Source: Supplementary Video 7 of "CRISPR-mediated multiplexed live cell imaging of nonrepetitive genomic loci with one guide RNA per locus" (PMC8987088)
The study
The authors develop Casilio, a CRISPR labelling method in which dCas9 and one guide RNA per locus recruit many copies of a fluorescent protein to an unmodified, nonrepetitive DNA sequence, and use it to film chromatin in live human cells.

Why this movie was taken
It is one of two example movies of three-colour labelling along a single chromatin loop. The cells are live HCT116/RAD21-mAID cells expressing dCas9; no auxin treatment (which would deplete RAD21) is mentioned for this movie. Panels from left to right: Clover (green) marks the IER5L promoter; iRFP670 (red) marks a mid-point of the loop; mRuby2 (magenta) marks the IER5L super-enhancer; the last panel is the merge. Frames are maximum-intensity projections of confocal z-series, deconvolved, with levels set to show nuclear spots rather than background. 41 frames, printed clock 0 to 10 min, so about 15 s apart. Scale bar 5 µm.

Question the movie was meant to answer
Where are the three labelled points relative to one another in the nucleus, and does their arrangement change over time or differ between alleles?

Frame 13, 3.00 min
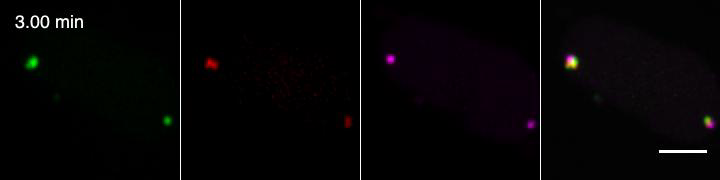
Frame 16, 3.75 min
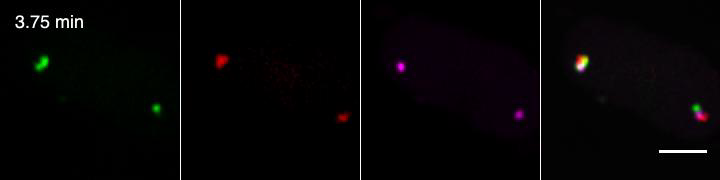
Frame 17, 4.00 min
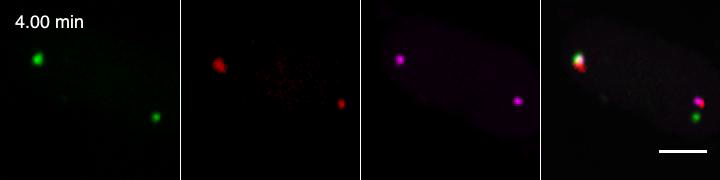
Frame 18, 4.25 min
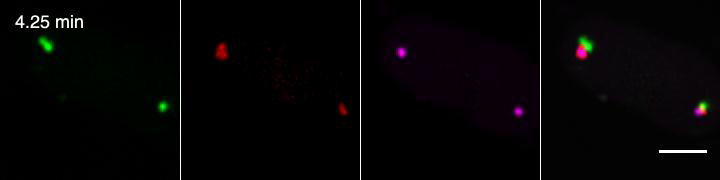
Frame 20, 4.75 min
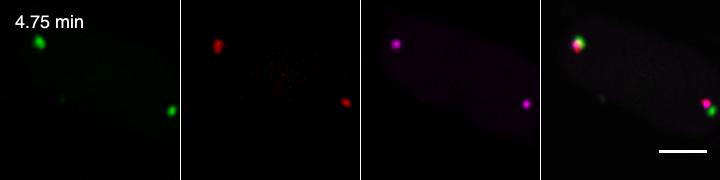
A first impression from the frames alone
Large-scale chromatin motion is quiet for about 2.5 min, then switches on and swings back and forth. Seen: the line between promoters keeps within about 17-20° for the first 2.5 min. It then turns to about 34° by 5.00 min, returns to about 13° by 7.50 min, and makes faster swings of 10° or more (about 26° at 8.00, 15° at 8.50, 32° at 10.00 min). The outline barely turns. The doublet allele hardly moves in the quiet period and then takes steps of about 0.5-1.5 µm. Inference: this looks like a change of state in the nucleus rather than constant thermal motion. Candidates are force from the cytoskeleton or a neighbouring cell, entry into prophase, or stress from accumulated illumination, since the change follows minutes of imaging.

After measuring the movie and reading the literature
One labelled spot speeds up; nucleus-wide switch unproven
In one nucleus the line joining two labelled gene spots starts swinging after about 3 min while the nucleus stays still: one spot clearly goes from slow to fast, but the other was already fast and may speed up a little too, so a switch in the whole nucleus is not shown and its cause is untested.

What cannot be shown comes first. The claim that only one spot changes was tested and did not reach significance overall (left-versus-right interaction p 0.08-0.15; clear in 1 of 3 channels). The cause, the identity of the spots and their 3D steps cannot be tested from these projections.

What is seen, in one nucleus: the line between the two spots stays within 17.5-19.9° for twelve frames, then ranges over 14-34°. The envelope holds at 25-29°, and the same measure recovers imposed turns. So the swing is not in-plane turning or drift.

The left, doublet spot sits at the nuclear pole with rms steps of 0.26 µm, then wanders inward with steps of 0.64 µm; its mean squared displacement rises 6-11 fold, with a change point at frames 14-15 in all three colours, weakly in red. The right spot was already fast (0.63 µm) while the line looked quiet, because its early excursion ran along the line. It later reached 0.77 µm, a 1.56-fold rise in typical step (p 0.04-0.055), so a smaller shared rise remains possible. Steps of the two spots are not positively correlated and have no persistence. Shortening of the line from about 15 to 8 µm enlarges late angles. 'The nucleus was quiet, then switched on and swung' is therefore too broad.

Video 6, the only other three-colour film, shows the opposite order in 1 of 2 spots, which argues against a general effect of time or dose. Videos 2 and 4 are slow throughout.

I favour a mainly spot-level release (about 65%) over a nucleus-wide rise (about 20%). Whether the spot is a locus or a poorly anchored probe body is open. A Clover-only body wanders through the same nucleus, and multi-motif guides can form nonspecific foci; yet both main spots carry all three colours and are present in the raw image (Supplementary Fig. 2g).

A side inference concerns the film's own question. Red-magenta-green interleaving gives the smoothest path for moving spots, and separation rises with speed, as expected if colours were taken seconds apart. Against it, Video 6 suggests another order and one lag estimate is impossible. Part of the apparent rearrangement is probably delay.

The paper plots distances within alleles in ten nuclei (Supplementary Fig. 6), and reports no such motion. The nearest work opened is light-triggered telomere movement, PMC5876328. What is left is one abrupt mobility change in one spot.

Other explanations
1. Nucleus-wide rise in mobility: both spots faster (left 2.5x, right 1.56x), statistically not excluded. Against: right already at 0.63 µm rms early, no correlated steps, Video 6 reverse. About 20%.
2. Accumulated light as the cause (could act through 1 or the best reading). For: background of iRFP670 and mRuby2 fades during the film; light-activated KillerRed damage moves telomeres (PMC5876328). Against: Video 6 slows with time (1 of 1). No dose test available. About 10%.
3. Prophase. No condensation seen, area 143 to 129 µm² (partly bleaching); no DNA channel over time. About 2%.
4. Cell, neighbour or stage movement. Against: static outline and a roughly fixed dot (jitter of several px). About 3%.
5. Roll of nuclear contents about the long axis: not testable in projection; does not readily explain both spots moving inward along the axis. About 5%.
6. Quiet phase partly an artefact of projection (z motion at the pole): needs z-stacks, not available. 10-15% contribution.
7. Tracking noise or bleaching. Three channels agree on the left spot. About 2%.
Items 2 and 6 overlap with others, so figures do not sum to 100.

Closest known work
Nearest opened: PMC5876328, light-activated oxidative damage makes some telomeres move directionally within about 1 min in human cells. Same: locus mobility rises during illumination, in some loci only. Differs: telomeres, deliberate damage, directional rather than random walk.
PMC5863892 (opened): gRNA labelling gives nonspecific foci, worse with more motifs. Same: multi-motif gRNA; differs: dCas9/gRNA systems other than this one, and no mobility switch in the passages read.
PMC10617993 (opened, passages): chromatin motion classes; no abrupt switch in those passages.
Not opened (abstracts only): PMC6028458, directional motion of damaged DNA; PMC10022681, CRISPR locus dynamics.
Left as new: an abrupt slow-to-fast change of one three-colour spot, in one nucleus.

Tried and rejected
My first version said only one spot changes; the interaction test run since did not support that firmly, so it is narrowed. Fixed dot as precise drift marker: too dim. Videos 1 and 3: spot swaps in one, wrong scale bar in the other; not used numerically. Channel-order test in Video 6 gave a different order, and lag estimates vary from 2 to 21 s: treated as approximate. Not possible here: 3D step sizes, dose series, DNA channel over time, competitor control for this cell. Literature searches found no close match.

